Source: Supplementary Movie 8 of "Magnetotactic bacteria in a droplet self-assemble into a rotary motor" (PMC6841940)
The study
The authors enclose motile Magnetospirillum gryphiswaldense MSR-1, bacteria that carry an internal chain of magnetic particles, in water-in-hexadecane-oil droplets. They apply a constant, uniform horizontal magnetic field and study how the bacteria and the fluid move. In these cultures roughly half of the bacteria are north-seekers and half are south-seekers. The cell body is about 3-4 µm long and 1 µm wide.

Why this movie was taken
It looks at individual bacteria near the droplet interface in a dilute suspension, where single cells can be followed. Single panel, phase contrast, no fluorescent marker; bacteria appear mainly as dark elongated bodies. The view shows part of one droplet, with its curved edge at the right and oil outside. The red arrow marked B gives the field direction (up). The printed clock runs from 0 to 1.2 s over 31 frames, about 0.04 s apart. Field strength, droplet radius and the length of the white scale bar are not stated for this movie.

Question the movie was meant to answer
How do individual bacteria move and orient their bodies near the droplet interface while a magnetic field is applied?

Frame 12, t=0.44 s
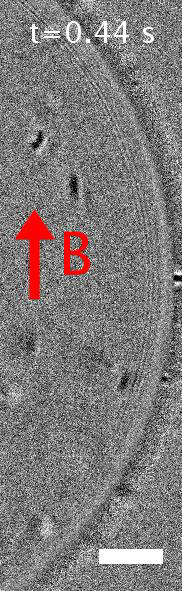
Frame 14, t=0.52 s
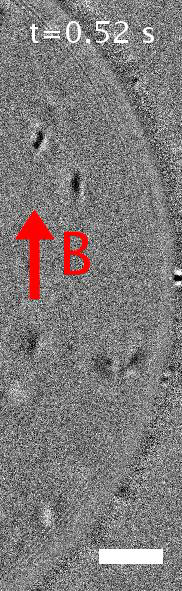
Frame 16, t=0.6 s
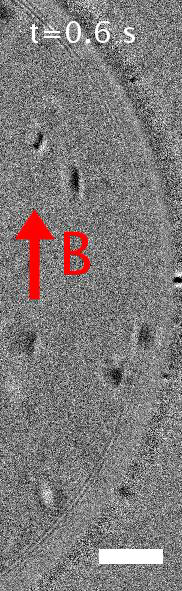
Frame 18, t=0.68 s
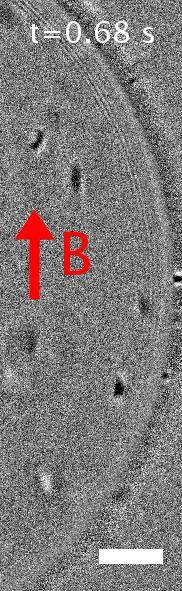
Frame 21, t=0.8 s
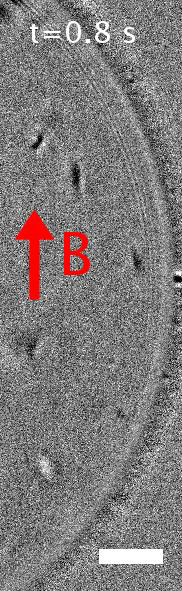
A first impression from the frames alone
The probable south-seeker seems to be one continuous wall-follower that crosses the focal plane and leaves the field axis by about 45°. Seen: a dark blur (frames 12-16) becomes a sharp dark body (17-19), fades (20-22), and a bright blur travels from about frame 24 along the interface against B. The positions join up at a plausible swimming pace, and the later path bends from almost antiparallel to B to roughly the wall direction. Established: defocus on opposite sides of the focal plane can give dark or bright contrast in phase contrast. Inference: the fade is probably the contrast null of a single cell moving steadily in depth while the droplet wall turns it. This would give a second clear wall-follower of opposite polarity, which the notes left open, and would show the guidance is three-dimensional. Identity across the fade is not proven.

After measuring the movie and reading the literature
South-swimming bacterium turns along droplet wall while defocusing
In one event, a bacterium swimming against the magnetic field arrow reaches the curved droplet wall and turns roughly along it while its image changes from dark to bright, probably because it moves in depth: one unmarked southward example of the wall alignment that the authors already describe.

Three tests that the full claim needs could not be run: depth calibration, polarity by field reversal, and a field-off or wall-free comparison. What follows is 1 event in 1 movie.

Magnetotactic bacteria in a droplet are steered by the field, which turns them along its axis, and by the wall, which turns them along itself. Movie 8 was shown for one north-going cell. The question is whether a southward object, first dark and later bright, is one cell doing the same.

A dark blur drifts toward the wall in frames 13-16, is sharp in 17-18 and weakens by 22. In frames 17-22 it swims within about 2° of exactly against the field; in frames 25-29 a bright blur moves 46±4° away from that axis. Between them, a weak dark core persists to frame 26 with a bright flank beside it from about frame 22. The same search at shifted positions never matched these signals (0 of 17-18 each), although the margin for the faint core in frames 23-26 is small, 3.50 against 3.12. The bright path has no detectable predecessor before frame 21, and the dark one no successor after 26.

Some results go against a simple reading. Dark and bright coexist, which literally meets the first reader's refutation test; I read it as one diffraction pattern changing sign because the parts lie about a cell length apart and move together. A straight extrapolation misses the bright positions by 2.1-4.3 µm, so the cell must turn and appear faster, as a swimmer flattening its path at the wall would (inference). I put single identity at about 85%.

The interpretation needs narrowing. The cell is not a wall-follower throughout: it starts about 12 µm away and meets the wall at about 20°. The later path lies 13-17° inside the projected wall direction, meaning either sliding out of plane or leaving the wall. Depths from one sphere are awkward and ill-constrained. Bacterial phase-contrast images do encode depth (PMC4659942), but depth here is inferred. A backward-swimming north-seeker is possible, since the authors mention reversals. The north-goer, in 7 of 7 sampled frames, stayed dark with a halo. Movie 2 was too crowded to test repetition.

The authors already state that bacteria of both polarities align with the interface. Of all figures viewed, only Supplementary Fig. 2 shows this experiment; its arrows mark the north-goer, while the southward cell is visible but unmarked. Wall-following and U-turns of the same strain were later analysed in flat chambers (PMC9365388). What is left as new is one measured southward track and its contrast change: a modest example, and a caution that fading in this movie need not mean disappearance.

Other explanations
1. Two cells, a dark one leaving focus and a bright one entering (about 12%). For: dark and bright coexist in f22-26, which literally meets the first reader's refutation test; linear extrapolation misses by 2.1-4.3 µm. Against: neither has a separate track before f21 or after f26; they move together mostly within 4 µm. A second cell appearing from and vanishing into deep defocus at the same place is not excluded.
2. Wall flicker or glint (about 2%). For: ring contrast flickers. Against: spot moves, beats shifted-position nulls (0 of 17-18), and is inside the ring band by f27-29.
3. North-seeker swimming backward after a reversal (20-25%). For: authors mention a reversal motion sequence. Against: no reversal seen in about 0.7 s.
4. Contrast change from body rotation, or halo/phase fringe without much depth (about 15-20%). For: the in-focus north-goer has bright halo up to 5.9 sigma in f8, and the target's shape changes at f17-20. Against: in f26-29 bright replaces dark rather than flanking it, which the north-goer never shows.
5. The turn is caused by the passing north-goer (about 5%). Against: the pass is at f13-14, the 46° heading is seen at f25-29 beside the wall.

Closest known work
PMC6841940 (source, opened): nearest. Wall alignment of MSR-1 in this same movie, stated for both polarities. Left as new: one measured southward track and its contrast change.
PMC9365388 (eLife 2022, opened at passages): MSR-1 in flat round microchambers follows walls and makes U-turns from competing wall and magnetic torques, with a scheme for south-seekers. Differs: quasi-2D solid walls, 0.05-0.5 mT in the passages read, analysis of cells with north pole in front.
PMC4659942 (Nat Commun 2015, opened at passages): 3D tracking from defocused phase contrast. Same optical principle; no magnetotaxis or droplet.
PMC12440351, PMC12045620, PMC7419309: seen in search only, not opened.

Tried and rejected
- Global median background left wall flicker; replaced by a median excluding nearby frames and by wall coordinates with radial median removal.
- Detection above 4.5 sigma lost the object in f23 and locked onto a static wall speck near (122,490).
- Bright peak at (134,463) in f24 is contaminated by the wall band; not used in heading fits.
- First null compared a tuned track with untuned ones and gave a dark-core null max of 3.09; repeated with the same search for both.
- Linear prediction of the dark track across the gap fails by 2.1-4.3 µm.
- Depth from a spherical wall: came out awkward for the claim, and too sensitive to 1-2 µm ring error.
- Second bright blur: mean 3.96 sigma over f3-19 against null max 3.46 (0 of 44), a narrow margin; noisy after about f19. Not counted as a repeat.
- Movie 2 directional power: no resolved cell tracks; uninformative.

